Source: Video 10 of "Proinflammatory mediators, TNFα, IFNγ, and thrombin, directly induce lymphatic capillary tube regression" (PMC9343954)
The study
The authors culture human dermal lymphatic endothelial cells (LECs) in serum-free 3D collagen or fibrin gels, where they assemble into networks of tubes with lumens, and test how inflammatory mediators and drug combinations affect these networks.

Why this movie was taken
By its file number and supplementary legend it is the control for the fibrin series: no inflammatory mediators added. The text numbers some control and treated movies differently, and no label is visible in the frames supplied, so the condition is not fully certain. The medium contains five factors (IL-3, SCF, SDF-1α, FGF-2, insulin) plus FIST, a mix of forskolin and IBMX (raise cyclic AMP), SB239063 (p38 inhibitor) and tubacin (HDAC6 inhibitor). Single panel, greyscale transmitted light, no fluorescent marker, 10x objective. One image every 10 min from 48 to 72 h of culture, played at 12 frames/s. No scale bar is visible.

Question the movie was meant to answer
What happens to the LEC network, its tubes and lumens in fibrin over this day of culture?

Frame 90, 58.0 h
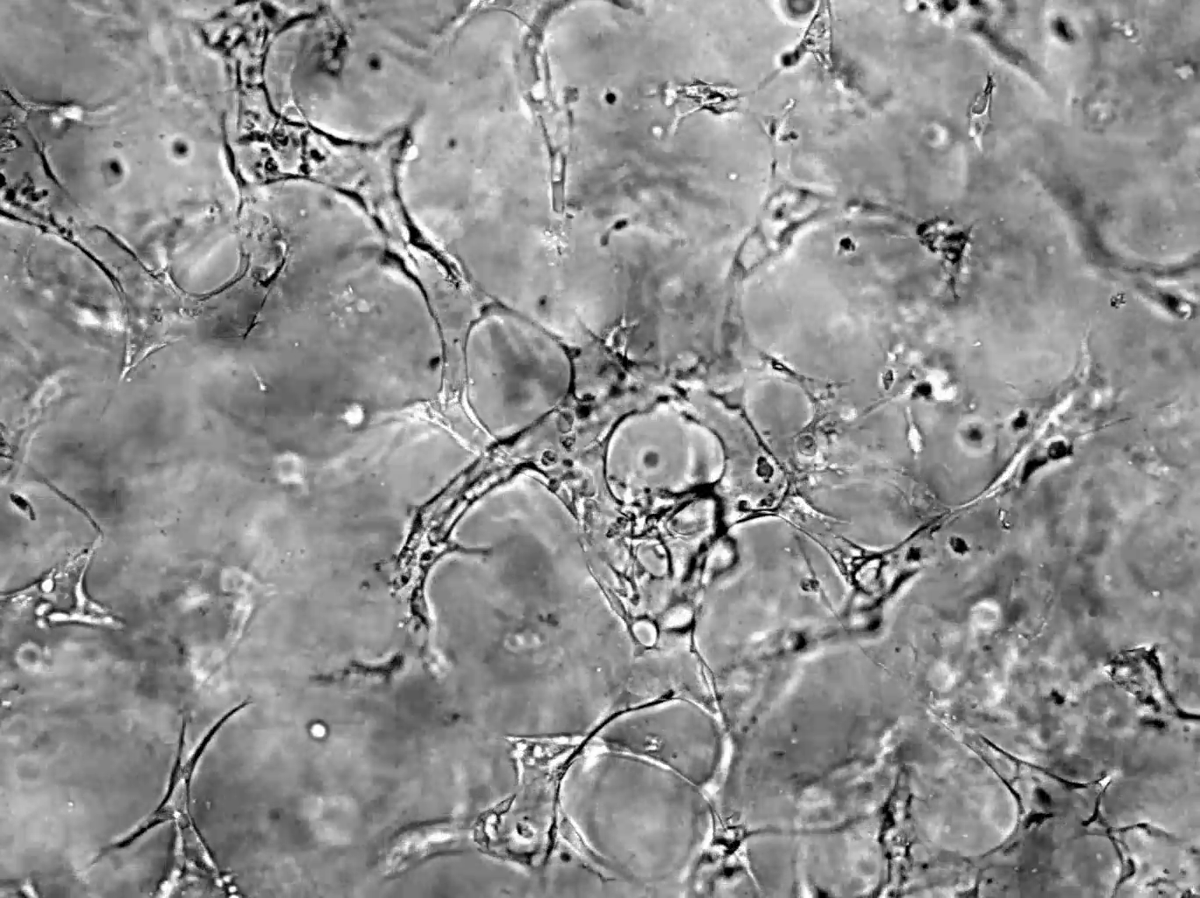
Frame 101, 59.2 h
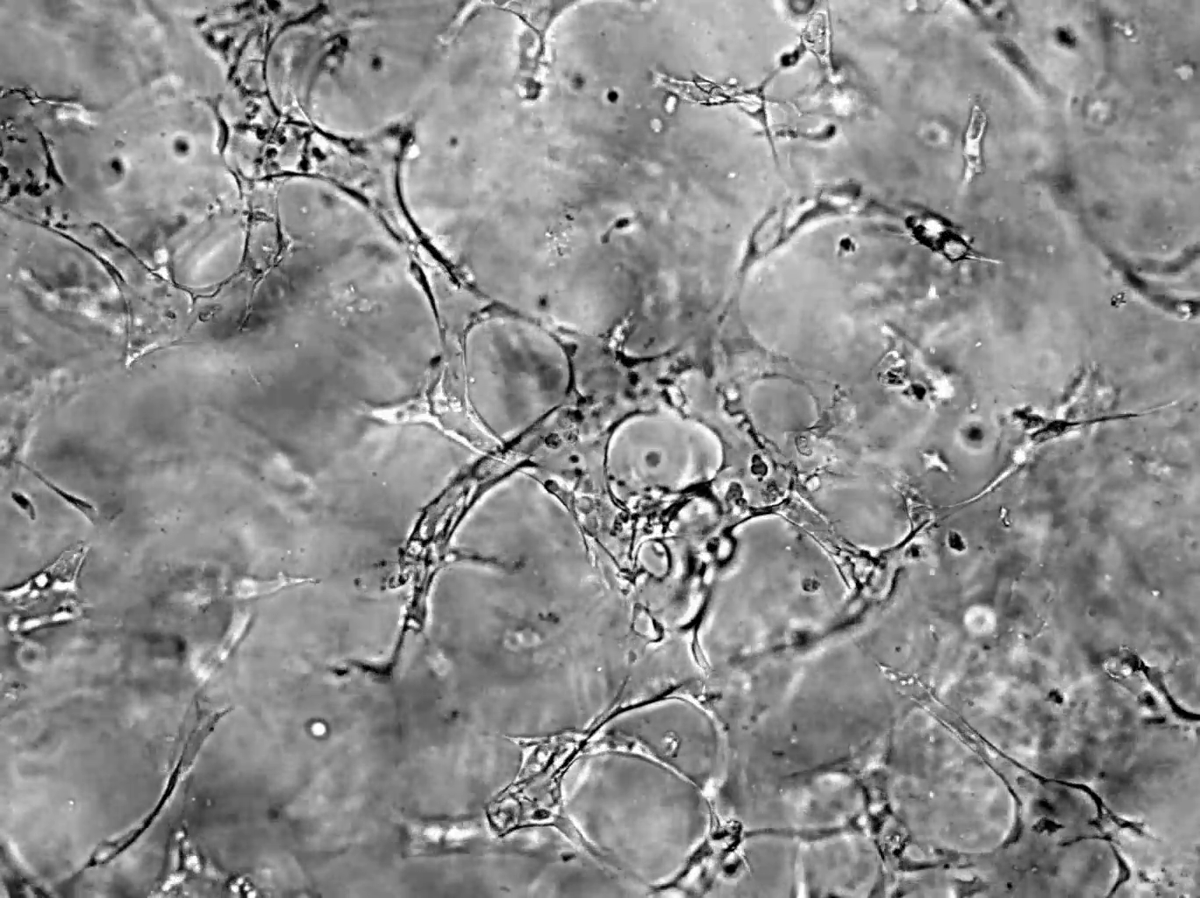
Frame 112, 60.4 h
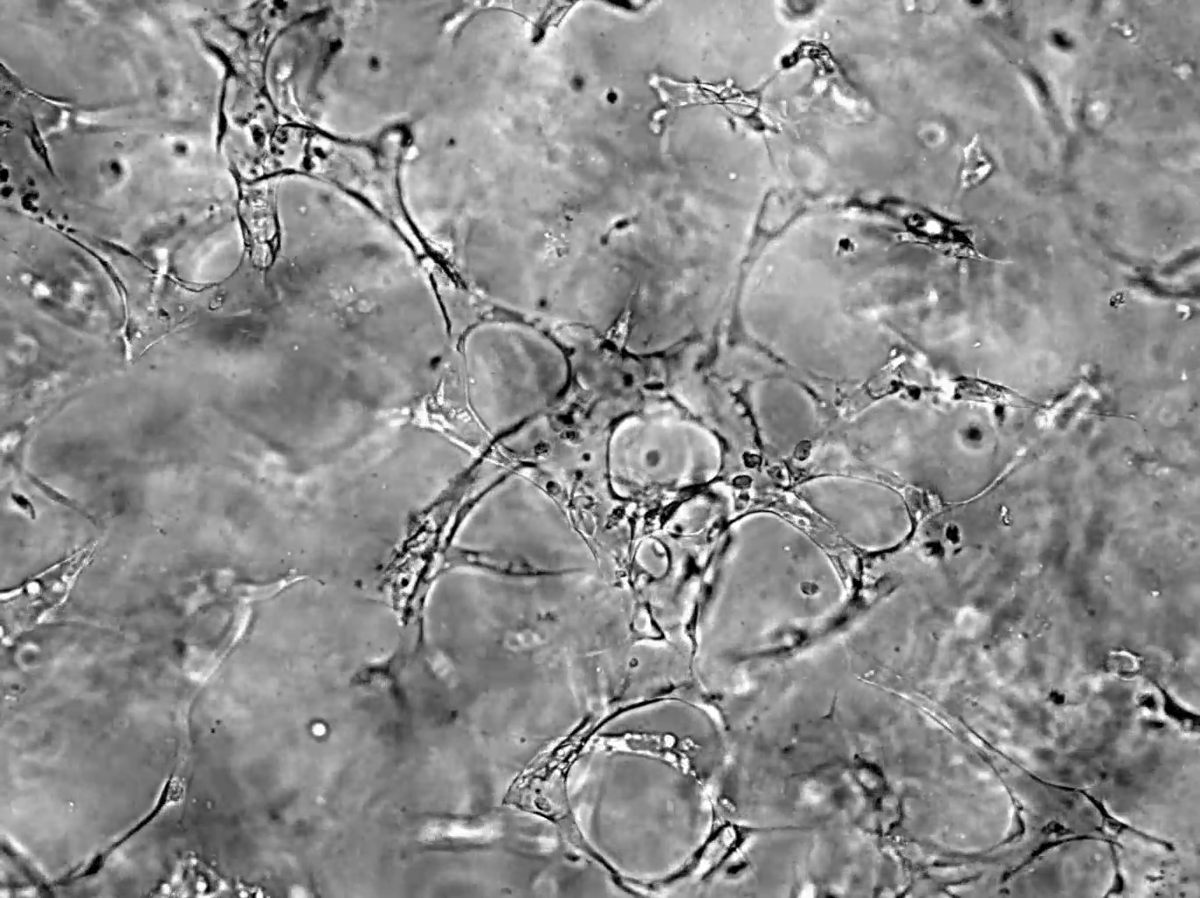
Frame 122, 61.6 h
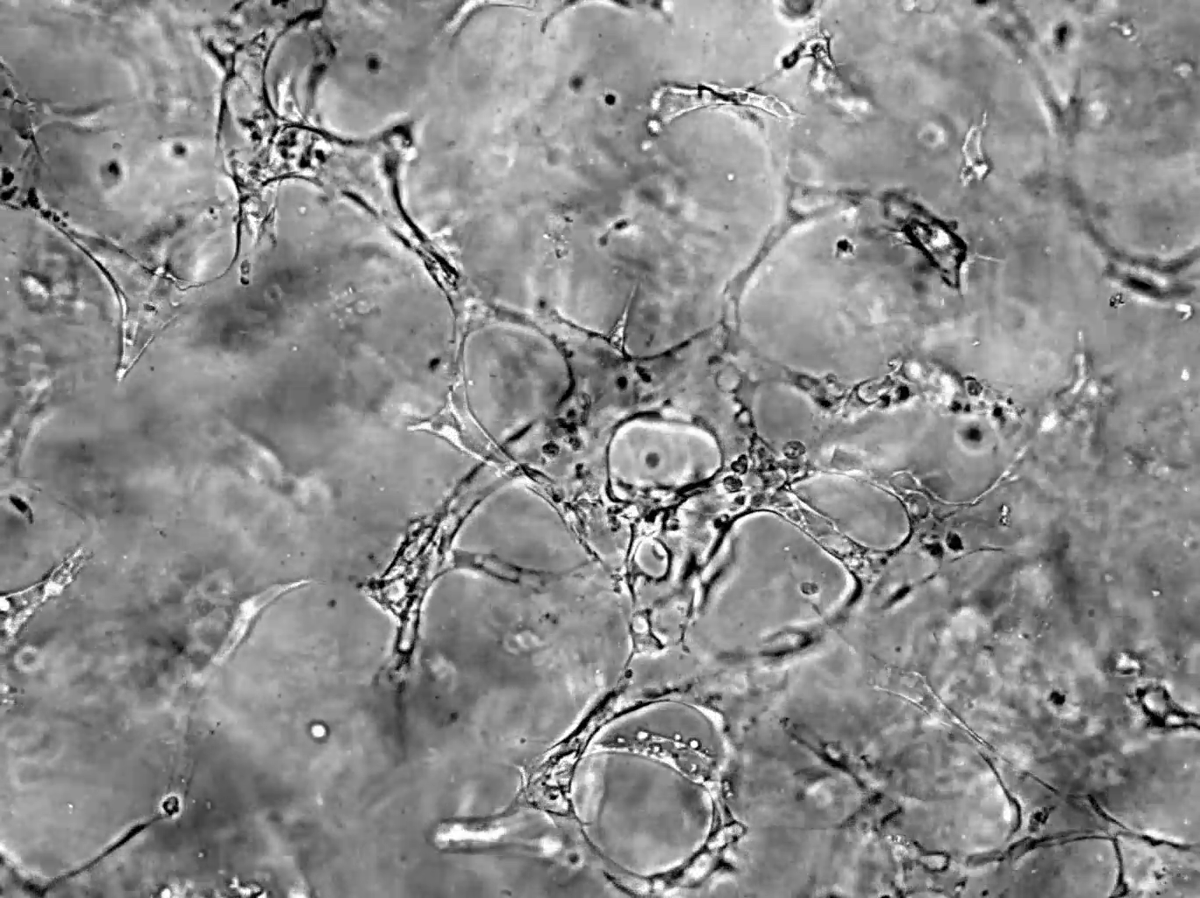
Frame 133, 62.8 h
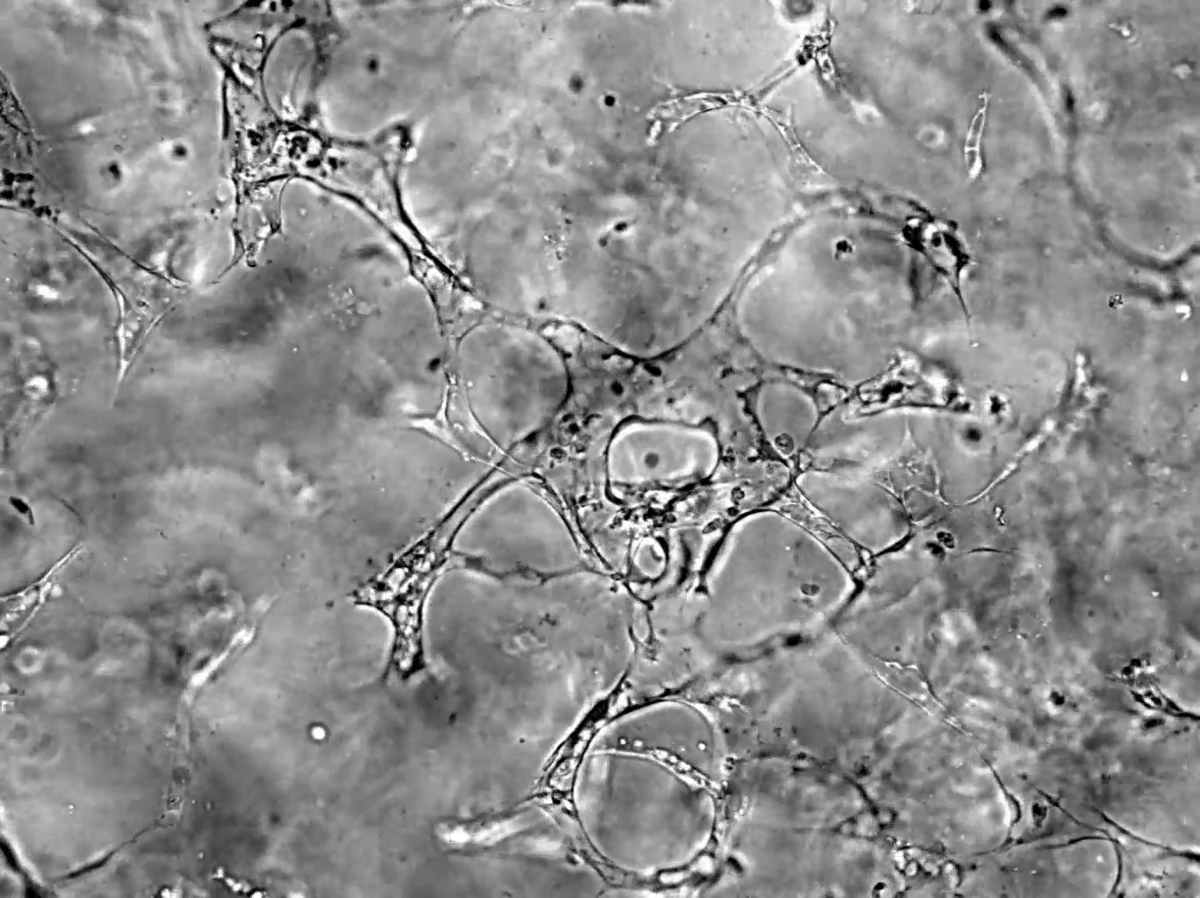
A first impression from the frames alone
A small body left at a retracting process tip stays fixed for hours, and a migrating cell later arrives at exactly that spot. Seen: the hanging process ends on a small dark body at about 54-56 h, then thins away by about 57-58 h and leaves the body alone in the space. The body stays in almost the same place until about 63.7 h. The lower-right trunk's leading cell runs directly up to it by about 64.1-65.0 h and covers or incorporates it by 65.7 h. By 66.5 h the new process lies along nearly the same line as the lost one. The notes describe the withdrawal and the later rebuilding but not the marker joining them. Inference: the retracting cell may leave debris, retraction fibres, aligned fibrin or a proteolytic track that guides a second cell hours later. Alternatives are chance, a pre-existing fibrin bundle, or attraction to the debris itself, since endothelial cells can take up dead material.

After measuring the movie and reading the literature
One cell retraces a lost strand's path
In one event, a strand of lymphatic vessel cells broke and thinned to a thread, leaving a speck of debris on its path, and hours later a cell advanced along nearly the same path, enclosed the speck without moving it, and rebuilt the strand; what guided the cell is untested.

This is one event in one of five movies. Its cause was not tested and cannot be from transmitted light alone: no focal stack, no labelled fibrin or membrane, no cutting of the thread.

What is seen. At the start the hub and lower-right trunk are joined by one strand passing the future site of the body. A refractile sphere buds from it at about 50 h, becomes granular and, after a shape change, appears to be the dark body at the tip of the hub-side remnant by frame 72. The strand loses its bulk, leaving a thin thread on the route at frames 46-90. The remnant fades by frames 94-100 and the body stays, its tracked position varying by at most 8 px at frames 79-157, while a gel speck varies by 3-4 px. The lower-right cell starts back at frames 93-99 near the thread's lower end, reaches the body's lower side at frames 135-143, flows round it and continues to the hub by about frame 164. The rebuilt strand lies a median of 3.2 px from the frame-5 strand and 2.3 px from the frame-69 thread, against a width of 20-25 px; the match to the frame-86 thread is poorer, up to 14 px. The body is not carried away.

What is inferred. The body looks like a marker on the route more than a destination, because the cell was on the route before reaching it and went past it. In main, dark bodies are reached no more than matched empty points (0.29 v 0.32), but Videos 14 and 15 show small untested excesses (0.30 v 0.27; 0.27 v 0.18), and one Video 14 process runs to a dark body. Attraction is not excluded.

Is retracing general? Not shown. Of the 15 largest patches of texture lost in main, 4 were at least half refilled later and 11 were not; the right-hand arch stayed largely empty. Lost pixels overall were refilled more than shifted maps (0.36 v 0.16-0.20), but cells that merely shifted also give this. A second test found no excess and could not separate the known case. No full repeat was found in four other movies; one thread in Video 15 re-thickened.

The same laboratory describes matrix-free guidance tunnels through which endothelial cells move without further MT1-MMP, so re-entry of an old route is expected in this type of culture. The source paper's text, as read and searched, and its fixed fibrin figures (1, 3, 6, Supplemental Figure 3) do not report it. What is left as new is a single filmed example in lymphatic cells in fibrin.

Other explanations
1. Attraction to the body (about 15%). For: the tip reaches and wraps it; one similar contact in Video 14; apoptotic endothelial cells are reported to attract endothelial cells (PMC13026904). Against: the cell is on the old route more than 100 px before the body and continues past it. Census (thresholds 1.8/2.2/2.6, bodies v distance-matched empty points): main 0.45/0.29/0.24 v 0.44/0.32/0.24; Video 14 0.52/0.30/0.22 v 0.40/0.27/0.17; Video 15 0.49/0.27/0.16 v 0.33/0.18/0.12. The excess in Videos 14 and 15 favours attraction; it is untested, instances repeat between two start times, and the census missed the target body.
2. Chance or regrowth toward the hub in a crowded network (about 17%). For: n = 1 and most lost patches are not refilled. Against: the match follows the bend for more than 100 px within half a strand width. No probability can be attached.
3. Overlap at different depths (about 3%). Against: body, thread and cell edges are similarly sharp, and the cell edges bend round the body. No focal stack.
4. Stabilisation artefact (movies were stabilised): rejected, a nearby speck controls for it.

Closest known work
Nearest: PMC9441561 (opened at passages), same laboratory: endothelial tube formation makes matrix-free vascular guidance tunnels, and once these exist cells and networks migrate and remodel without MT1-MMP. Same: movement along ready-made spaces. Differs: the passages read do not describe a cell retracing a broken strand past debris, nor lymphatic cells.
PMC13026904 (opened at passages): apoptotic HUVECs attract endothelial cells and can link two sprouts on Matrigel. Differs: added cells, minutes to hours, no old route.
PMC6863948 (abstract opening only): corneal revascularisation favours new sprouts over abandoned vessels; a contrasting result.
PMC3655287 (abstract opening only): vascular islands in regression and regrowth.
Left as new: one filmed example in lymphatic cells in fibrin.

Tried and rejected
Pixel re-entry test in five movies: zero shift v 30/48/72-px shifts: main 0.43 v 0.49, Video 11 0.41 v 0.48-0.49, Video 4 0.40 v 0.50, Video 14 0.55 v 0.49-0.53, Video 15 0.58 v 0.52-0.61. Not consistent, and its positive control was weak.
Lost-patch test, main only: 0.36 v 0.16-0.20, but confounded by neighbouring cells and weak at the known event (0.26).
Automatic path tracing and a kymograph on one such path: mistraced, replaced by hand tracing.
First body census returned no numbers; rerun.

